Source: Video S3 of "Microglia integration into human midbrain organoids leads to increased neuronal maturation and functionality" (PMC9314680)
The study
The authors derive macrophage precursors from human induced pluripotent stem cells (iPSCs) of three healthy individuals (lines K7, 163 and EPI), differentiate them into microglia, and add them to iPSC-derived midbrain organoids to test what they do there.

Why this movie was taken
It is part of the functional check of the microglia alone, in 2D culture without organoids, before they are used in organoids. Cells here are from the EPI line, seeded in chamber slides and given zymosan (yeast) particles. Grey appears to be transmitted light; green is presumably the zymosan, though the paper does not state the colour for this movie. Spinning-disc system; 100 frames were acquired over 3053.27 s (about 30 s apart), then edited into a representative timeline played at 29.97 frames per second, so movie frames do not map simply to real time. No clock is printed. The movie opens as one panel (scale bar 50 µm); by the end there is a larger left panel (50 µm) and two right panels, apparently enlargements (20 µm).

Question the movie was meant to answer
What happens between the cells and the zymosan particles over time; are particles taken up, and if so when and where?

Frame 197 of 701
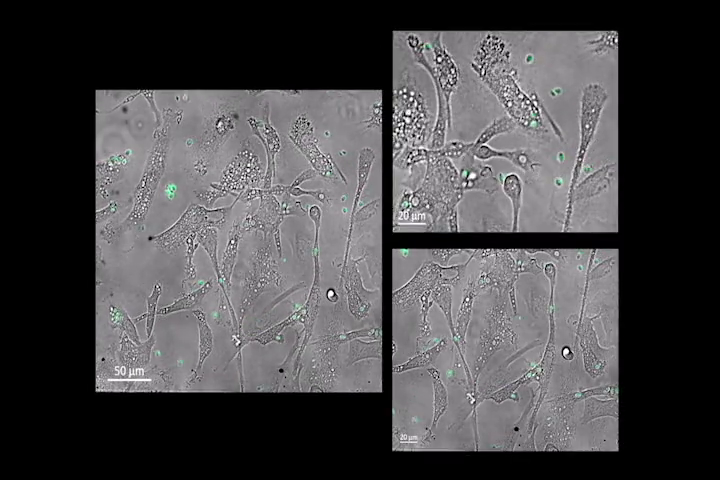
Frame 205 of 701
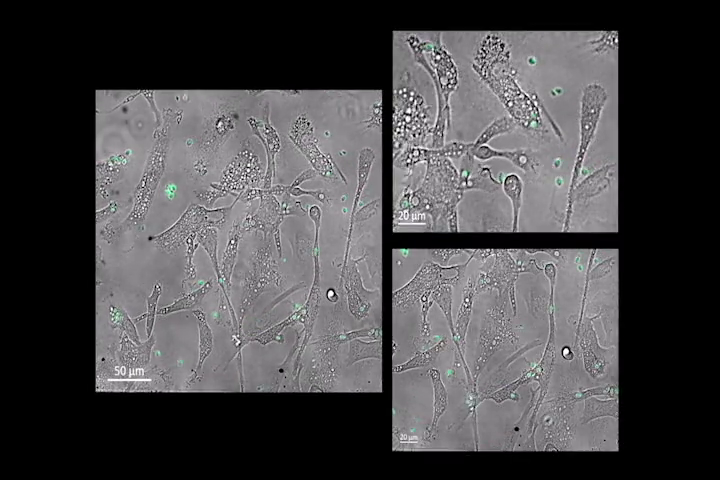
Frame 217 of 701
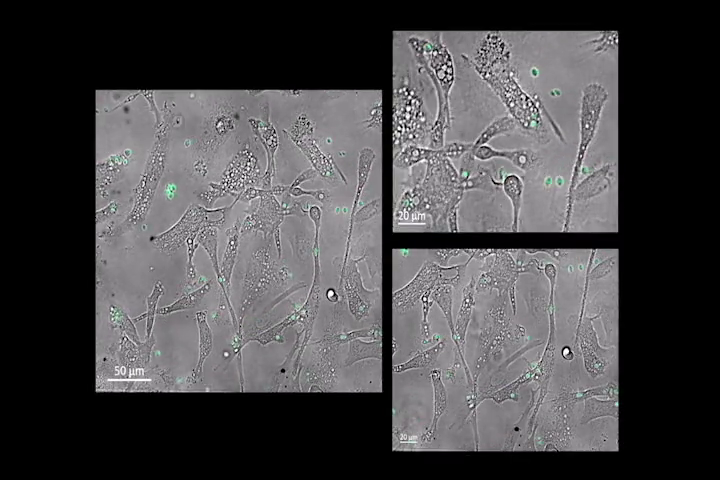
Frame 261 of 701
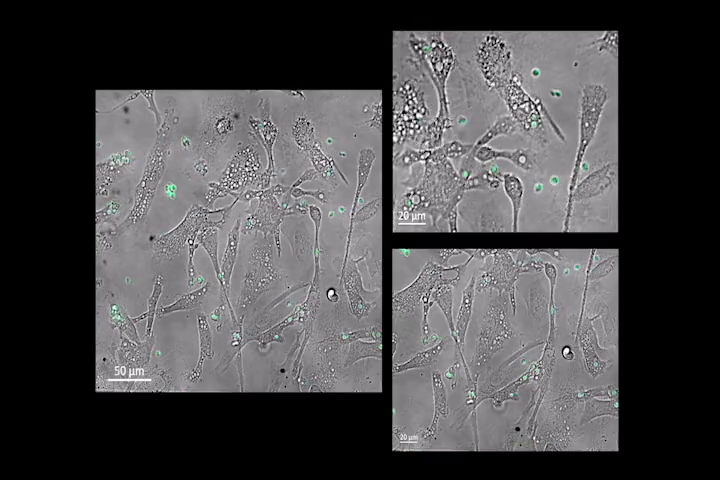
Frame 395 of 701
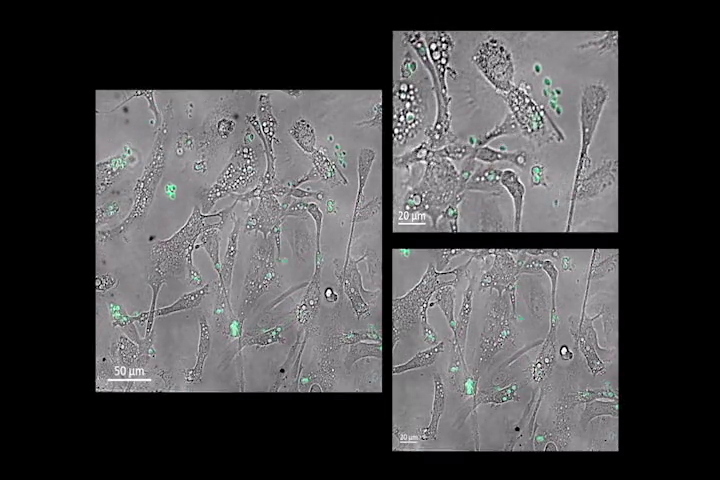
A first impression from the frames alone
A particle first held by one microglial cell ends up in its neighbour. A particle settles on the round-headed cell. The broad cell's ruffle sweeps to it, collapses, regrows and compacts, and the particle moves about 7 µm away from the round-headed cell, gains a dark rim and joins a row inside the broad cell's sheet. The round-headed cell neither ruffles nor keeps it. This looks like competition for, or transfer of, a bound target, with the more ruffling cell winning. Drift of a weakly held particle into the ruffle is the main alternative.

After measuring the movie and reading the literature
Ruffling cell takes particle resting beside neighbour
In one event, a yeast particle that had lain against one human microglia-like cell for about five minutes moved about 7 µm into the ruffling sheet of a neighbouring cell, but the movie cannot show whether the first cell ever held it.

What the claim most needs, proof that the first cell held the particle, cannot be obtained from this single-plane movie. There is one event, in one of three live movies.

The event is real. The particle is absent at frame 167 and present at 177 against the flank of a rounded cell. It stays within about 3 pixels until 243, about five minutes, then moves about 7.5 µm in roughly a minute into a neighbouring sheet and gains a dark rim. A reference particle shifts less than a pixel, so stage drift and splices are excluded.

The first reading goes further than this. I tested whether the particle behaved as bound or loose, and the test was inconclusive. On clean acquisitions its mean step was 1.05 px during the dwell and 0.57 px after capture (p = 0.44). It was greater than the reference (p = 0.010, uncorrected), but no different from four other particles, three of them resting outside cells. Head and particle moved in opposite directions vertically, +1.4 and -1.7 px, which is weak evidence against firm binding. No cup or deformation is seen on the head. Contact in projection is all that is shown.

The rest of the story also needs narrowing. The winning sheet may belong to a diagonal cell, not the broad one. It was already ruffling at 165, before the particle arrived. The row that the particle joins is mostly white vacuoles appearing where the ruffle collapsed; they look like macropinosomes, but this is untested. The rounded cell shows small ruffle-like structures later.

The most likely account is ordinary ruffle capture of a particle lying outside a neighbouring cell (about 65%). Removal from a cell that had bound it is possible (about 15%), as is passive drift followed by uptake (about 15%): loose particles in this panel move up to 5 to 8 px per acquisition. Force, internalisation and sheet ownership are untested.

Sampling by eye found no clear hand-over in 0 of 2 other live movies; rare events could be missed. S4 and S5 are fixed cells. The paper reports uptake only; Figure S1B was not available.

Ruffle capture is described in macrophages, zymosan plunder between monocytes in human blood cells, and wrestling for targets between glia in zebrafish. What remains new is at most one example in iPSC-derived microglia with an external particle. Two membrane colours with z-stacks would settle it.

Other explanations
1. Bound by the rounded cell and pulled off by the sheet (about 15%). For: about 5 min of contact in projection; jitter no different from captured or resting particles; sudden move with ruffle compaction. Against: no cup, rim or deformation on the head; particle and head move oppositely in y. 
2. Passive drift into the sheet, then uptake (about 15%). For: unattached particles move up to 5 to 8 px per acquisition and one nearby track drifted left in 217-265. Against: nearly still for about 5 min, and the move coincides with compaction. 
3. Particle lay on the sheet itself, so no second cell was involved (about 5%). For: ruffle tip beneath it from 201. Against: it was there at 177 before the sheet visibly reached it. 
Splice or stage drift: excluded by the reference particle.

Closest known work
NEAREST: PMC7948798 (opened at passages): macrophage ruffles extend and roll over particles; it cites Patel and Harrison 2008 (not opened) for ruffles that capture particles and collapse beside them. Same: ruffle-led capture. Differs: mouse peritoneal macrophages, opsonised red cells. 
PMC3694118 (opened at passages): human monocytes take already ingested zymosan from other monocytes with a wide cytoplasmic tongue, both surviving. Same: zymosan, phagocyte-to-phagocyte. Differs: cargo was inside the first cell. 
PMC10820749 (opened at passages): Müller glia pass dying cells to microglia and 'wrestle' for targets in zebrafish retina. Differs: in vivo, apoptotic cargo, different cell types. 
PMC3809565 (opened at passages): macrophages and PMNs competing for Candida, population level. 
Abstracts only: PMC1976318 and PMC1988836 (lateral transfer of live Cryptococcus), PMC8355319 (macropinosomes from ruffles). 
LEFT AS NEW: at most one example in iPSC-derived microglia with a particle that was outside, not inside, the first cell.

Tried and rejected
Jitter as a sign of loose holding: first run (with blended frames) gave 0.95 against 0.42 px; on clean acquisitions 1.05 against 0.57 px, p = 0.44, so the argument was dropped. The difference from the reference particle (p = 0.010) is one of six uncorrected comparisons. Head template matching: score falls to about 0.57 by 251 and is not used later; local registration replaced it for the dwell. Darkest-pixel head edge: jumped to ruffles. Left-panel count of 127 changes: inflated by blends and title/zoom animation. Automatic tracks with a 9 px link radius may join neighbours, used only as a scale for drift. Possible second case in the lower enlargement, frames 169-397: first owner cannot be told, not counted.

